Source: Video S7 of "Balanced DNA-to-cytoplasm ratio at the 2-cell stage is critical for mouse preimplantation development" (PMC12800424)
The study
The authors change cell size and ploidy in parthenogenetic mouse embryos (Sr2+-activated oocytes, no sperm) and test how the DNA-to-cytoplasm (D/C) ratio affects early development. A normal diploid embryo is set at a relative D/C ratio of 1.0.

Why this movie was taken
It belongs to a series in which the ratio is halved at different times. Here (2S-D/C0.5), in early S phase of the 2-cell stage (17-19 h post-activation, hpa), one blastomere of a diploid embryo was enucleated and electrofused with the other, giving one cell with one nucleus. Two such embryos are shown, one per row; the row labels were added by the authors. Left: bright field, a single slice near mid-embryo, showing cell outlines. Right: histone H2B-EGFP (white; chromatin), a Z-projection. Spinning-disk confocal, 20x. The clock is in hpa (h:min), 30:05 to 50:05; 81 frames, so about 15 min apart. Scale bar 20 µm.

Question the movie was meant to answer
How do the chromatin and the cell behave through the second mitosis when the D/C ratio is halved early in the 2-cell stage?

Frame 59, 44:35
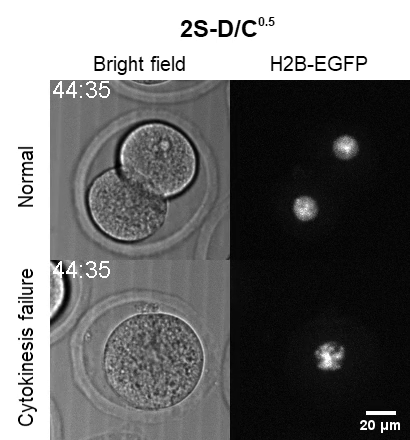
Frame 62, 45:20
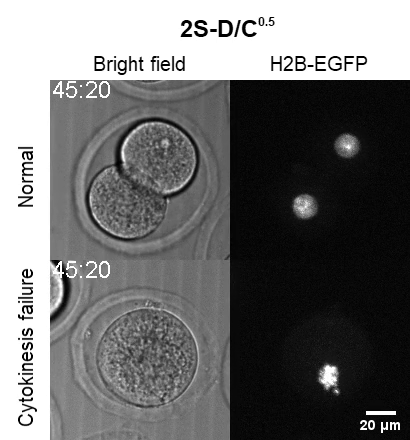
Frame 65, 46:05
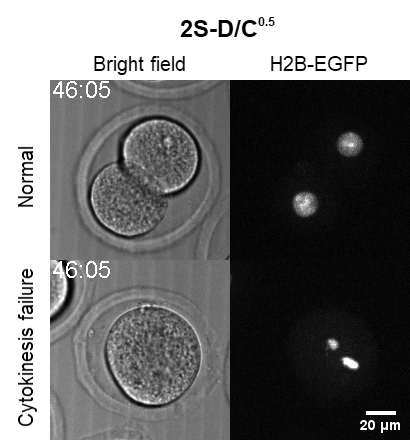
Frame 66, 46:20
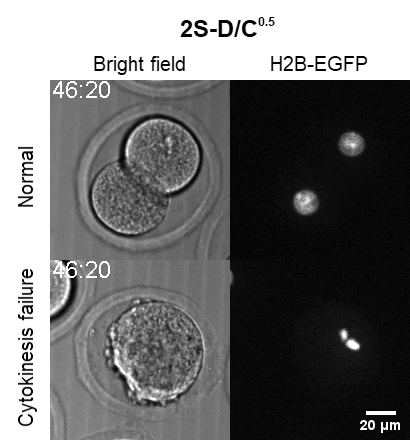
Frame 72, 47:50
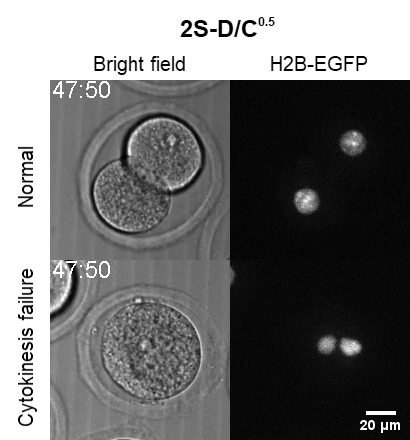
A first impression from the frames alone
Separated chromosome sets fall back together instead of elongating. Seen: the sets are about 17 µm apart at 46:05 but only about 9 µm apart at 46:20, when the upper cell's sets had nearly doubled their spacing (34 to 61 µm). They spread to about 16 µm only while the nuclei swell. Inference: anaphase B failed or the midzone collapsed, so a furrow-positioning signal may never have formed. This would put the primary defect in the spindle rather than in the contractile machinery. Tilt or depth in the projection could imitate it. It may be related to the authors' anillin movie, in which a haploid blastomere also brought its sets back side by side.

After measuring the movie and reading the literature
Failed division: separated chromosome sets draw back together
In one mouse embryo cell with twice the normal cytoplasm for its DNA, the two separated chromosome sets moved closer together in the projected image instead of further apart, while the cell began a one-sided pinch that then failed.

Three tests that would settle this could not be run: true 3D distance, spindle and midzone state, and the order of events inside a 15-minute gap. What follows is a projected distance and an inference about it.

After anaphase, chromosome sets should travel apart until the furrow cuts between them. The dividing embryo does this: 37 µm, then 66 µm fifteen minutes later, then 71. The failing embryo, the only one of its kind shown, does the reverse: 18.4 µm at 46:05, 9.4 at 46:20, then 15-18 µm while nuclei swell. The values hold across thresholds and are not drift or a splice. The observation is confirmed in projection.

Across the movies I opened, a fast fall to about half or less occurs in 3 of 6 failing cells whose sets had clearly separated: this one, the anillin-positive haploid (about 34 to 10 px over some 20 minutes, part of it clipped by the panel edge) and one haploid blastomere of Video S1 (about 48 to 20 px in 30 minutes). It is not seen in the other three: one approaches slowly, and the 'small' and 'asymmetric' spindle cells keep their sets apart. It is absent in 6 of 6 successful divisions, some of which show a slow fall of about a quarter. It is one route to failure, not the rule.

The mechanism is partly supported. A bent or collapsing spindle fits the unlike orientation of the two sets after 46:20 and the small, bent spindles reported in haploids. But a normal mid-anaphase pair also had plates well off perpendicular, so this is weak. The suggestion that no furrow signal formed fits poorly: a one-sided cleft forms and regresses on the far cortex, and the anillin cell accumulates anillin there too. The cleft's match to the equator is by eye and lasts three frames. I cannot say which came first: faint far-side anillin is visible from about 12.5-15 minutes, during the approach.

Depth remains the main rival; my bright-field test of it failed.

The paper labels this embryo cytokinesis failure; Fig 6E skips the closest point, and nothing I read describes re-approach. Other papers were seen only as abstracts. A modest new case of a known kind, testable in the authors' own stacks.

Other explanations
1. Axis tilting into depth (about 25%). FOR: one set is dimmer; unlike plate shapes could reflect tilt; no Z-stack. AGAINST: 18.4 to 9.4 µm needs a tilt to about 59 degrees with no elongation at all, and about 81 to hide a normal 60 µm; nuclei stay side by side to the end and at 52:05 in Fig 6E; two other cells behave alike, though also in two dimensions.

2. Cortical contraction or a failing furrow moves the sets (about 15%). FOR: blebbing starts in the same 15 min; far-side anillin may appear during, not after, the approach in mmc4. AGAINST: the notch regresses only after 46:50, when spacing was already growing; anillin is not regressing during the mmc4 approach.

3. Uncut or lagging chromatin tethers the sets and recoils (about 10%). FOR: loose chromatin at 45:20-45:35; a bridge in mmc4 Anillin+ at 5-7.5 min. AGAINST: no bridge seen at 46:05, within saturation and projection limits; mmc3 Asymmetric keeps a thread without closing up.

4. Ordinary drift of two nuclei in one cytoplasm. Fits the slow mmc2 lower blastomere (about 60 to 27 px over about 2 h), not a halving in 15 min. Slow falls of about a quarter also occur in successful cells (main upper 71 to 52 µm; one mmc6 embryo 79 to 59 px), so only the fast fall is distinctive.

5. Drift, focus or splice: rejected.

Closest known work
Nearest paper that I OPENED: PMC12800424 (source). Same embryo, same anillin cell, small/bent spindles and abnormal anillin in haploids. Left as new: only the measured fast re-approach, in 3 of 6 failing cells, and its absence in 6 successful ones.

Seen as abstract openings in searches only, NOT opened, so leads: 
PMC1853238: Plk1 inhibition blocks anaphase B and cytokinesis; same pairing, different cause. 
PMC8098747: EG5 and PRC1/KIF4A drive human spindle elongation; no re-approach in the part seen. 
PMC5177604: local ECT2 gives unilateral furrowing; resembles the one-sided cleft. 
PMC6598993: yeast telophase breaks, segregated sisters partly coalesce; a real reversal, different cause and organism. 
PMC11821524: cytoplasmic flow scales anaphase with cell size; normal embryos. 
PMC6811537: tetraploid mouse blastomeres; different defect.
Four searches found no report of this in low D/C mouse embryos, a shallow search.

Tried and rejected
Splice, drift and thresholds as the source of the 46:20 value: rejected. Blob segmentation merged the sets at 46:20; replaced by a two-component split. Bright-field depth test failed with its positive control. Automatic outline convexity missed the visible notch, so cleft position is by eye. In mmc4 the peak finder picked two peaks in one set at 0 and 5 min (9.8 px at 5 min is false; its own peaks give about 35). mmc5 dropped: the cell seems to divide and one set fades; its gap stays about 34-37 px, later about 30. mmc2 pixel size not recovered, and its top set nears the panel edge at 41:05. My first-draft claim that the approach precedes visible anillin: withdrawn after rechecking a check.

